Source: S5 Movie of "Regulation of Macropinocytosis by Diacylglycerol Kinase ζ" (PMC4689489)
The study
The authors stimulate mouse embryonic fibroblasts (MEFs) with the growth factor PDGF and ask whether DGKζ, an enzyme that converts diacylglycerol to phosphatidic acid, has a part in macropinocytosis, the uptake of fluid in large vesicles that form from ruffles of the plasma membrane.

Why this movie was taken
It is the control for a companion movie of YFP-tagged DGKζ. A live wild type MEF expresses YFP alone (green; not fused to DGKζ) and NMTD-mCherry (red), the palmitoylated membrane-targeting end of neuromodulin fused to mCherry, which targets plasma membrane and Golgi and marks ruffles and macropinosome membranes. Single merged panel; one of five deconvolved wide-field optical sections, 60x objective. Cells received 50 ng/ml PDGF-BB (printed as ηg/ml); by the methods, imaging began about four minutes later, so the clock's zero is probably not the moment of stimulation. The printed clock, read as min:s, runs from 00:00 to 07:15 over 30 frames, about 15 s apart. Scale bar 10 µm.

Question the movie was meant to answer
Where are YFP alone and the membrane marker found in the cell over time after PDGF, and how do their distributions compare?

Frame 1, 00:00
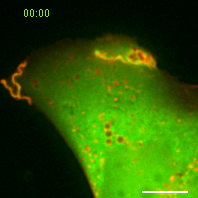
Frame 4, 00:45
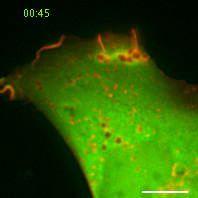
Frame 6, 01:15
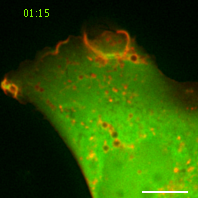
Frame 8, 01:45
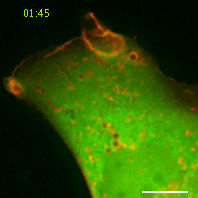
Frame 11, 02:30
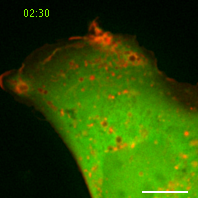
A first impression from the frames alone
Untargeted YFP is rich in the first front ruffle and cup base, yet scarce in later NMTD-bright folds. Seen: at 00:00-00:45 the front ruffle and the strips around its pockets are strongly YFP-positive. At 00:45-01:30 the cup base is a YFP-rich band with relatively little NMTD. The new folds from 00:30, the marginal ruffle at 02:30-03:15 and the tip arc at 04:30 are NMTD-bright with little YFP. Inference: ruffles differ in cytosol per membrane, with thick ridges at first and thin sheets later, so no single control ratio fits all ruffles. Uneven bleaching and thickness also contribute. The consequence is that a YFP-DGKζ signal at a thick ruffle base could be mistaken for recruitment.

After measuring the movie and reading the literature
Free YFP fills cup base more than arms
In one mouse fibroblast forming a drinking cup after PDGF, a fluorescent protein with no known target was about twice as bright, relative to a membrane marker, at the cup's base as in its thin arms, probably because the base holds more cytoplasm.

Two tests that would settle the cause, measured thickness and a second free fluorophore, cannot be run on this published single plane. What follows is one cell and one front cup.

The cell throws up a front ruffle with pockets in it. It opens into a cup with two arms, then collapses to a knot. Free YFP, which should mark cytoplasm, is bright along the first ridge and around its pockets, together with NMTD. From 00:45 the arms rise, NMTD-bright but dimmer in YFP. Choosing pixels by NMTD alone, in one brightness window, median YFP:NMTD is 0.73-0.90 at the base and 0.39-0.45 in the arms: 1.7-2.2 fold, in 5 of 5 frames. My earlier hand-picked spots gave more, but were chosen partly on YFP. Bleaching cannot make a contrast within a frame.

Time is less tidy than the first reader wrote. After bleach correction the front region falls from about 0.72 to 0.42 as ridge becomes knot, and tip excess falls from 0.37-0.53 to 0.12-0.29. Margin folds do not fall: YFP-poor from the start, and similar later. The late tip arc is no poorer in YFP than the early arms. So place and kind of fold matter, and 'early rich, later poor' holds for front and tip only.

The best explanation is inferred, not seen: a thick ridge holds more cytosol per membrane than a thin sheet. Front YFP is near the perinuclear median and below its maximum in 7 of 7 frames, though in one frame it slightly passes the 95th percentile. Against an easy reading, the band is wider in YFP than in NMTD in only two of three profiles, and the base is less sharp than the arms, so focus may contribute.

The paper already holds the core. It says YFP alone appears concentrated around new macropinosomes, cites this movie, and explains it by more cytoplasm in a distended lamellipodium. Fig 4F shows this cell at about 00:45, with the contrast visible. Fig 5 compares YFP and YFP-DGKζ, each over NMTD; Methods show no volume marker. Base versus arms is not described in the passages read. Fig 6 and S1 Fig concern other experiments.

The remedy is known: macrophage work divides probes by free CFP or mCherry to correct optical path length. S4 looks similar for YFP-DGKζ, but cannot separate thickness from recruitment. This is a sound caution and a new case of a known effect; no error in the paper's conclusion is shown.

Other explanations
(a) Bleaching alone: rejected for the spatial contrast (same frames) and as sole cause of the front fall (ratio falls about 40% after correction). <3%.
(b) Focus/optical section: about 12% as main cause, also a likely contributor. Seen for it: one plane of five; base less sharp than arms in 5 of 5 frames, though crowding could also lower that index. Against: arms are sharp, so being out of focus does not explain their low YFP.
(c) Sequential channels plus motion: 2%. For: ghosts beside moving arms, peak offsets 0-3 px; whole-field registration gave no usable peak. Against: base excess persists f4-8.
(d) Deconvolution/display scaling: 2%. Could exaggerate ratios; raw data not available.
(e) Real exclusion of YFP from actin-dense thin folds, or retention at the base: 3%. No actin marker or second free fluorophore, so untested.

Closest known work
PMC4689489 (source, opened): nearest for the effect. Same movie, same volume explanation, around new macropinosomes.
PMC4310286 (opened): nearest for the remedy. Macrophage cups, probes divided by free CFP or mCherry 'thereby correcting for variations in optical path length due to cell shape'.
PMC8355319 (opened): lattice light sheet of macrophage ruffles; 2D slices can distort; AktPH varies among ruffles and is strong near the base. No free-cytosol control in passages read.
LEFT AS NEW: only the measured base-versus-arm difference for free YFP in one cup, and its different course in front, tip and margin folds. Other search hits were not opened.

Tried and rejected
Hand-picked spots: biased towards YFP at the base; replaced by NMTD-only selection. Whole-periphery ratio: mixes ruffles, vesicles and lamella; its excess falls but its raw ratio rises late (0.91 at f30), so it is not evidence for a general fall. Left-margin first mask: caught vesicles, negative excess in several frames; replaced in a check. Whole-field channel registration: no usable peak. Profile f1 left ridge missed its ridge; f19 profiles too weak. S4-versus-S5 recruitment test not attempted: gains and expression differ between two single cells.

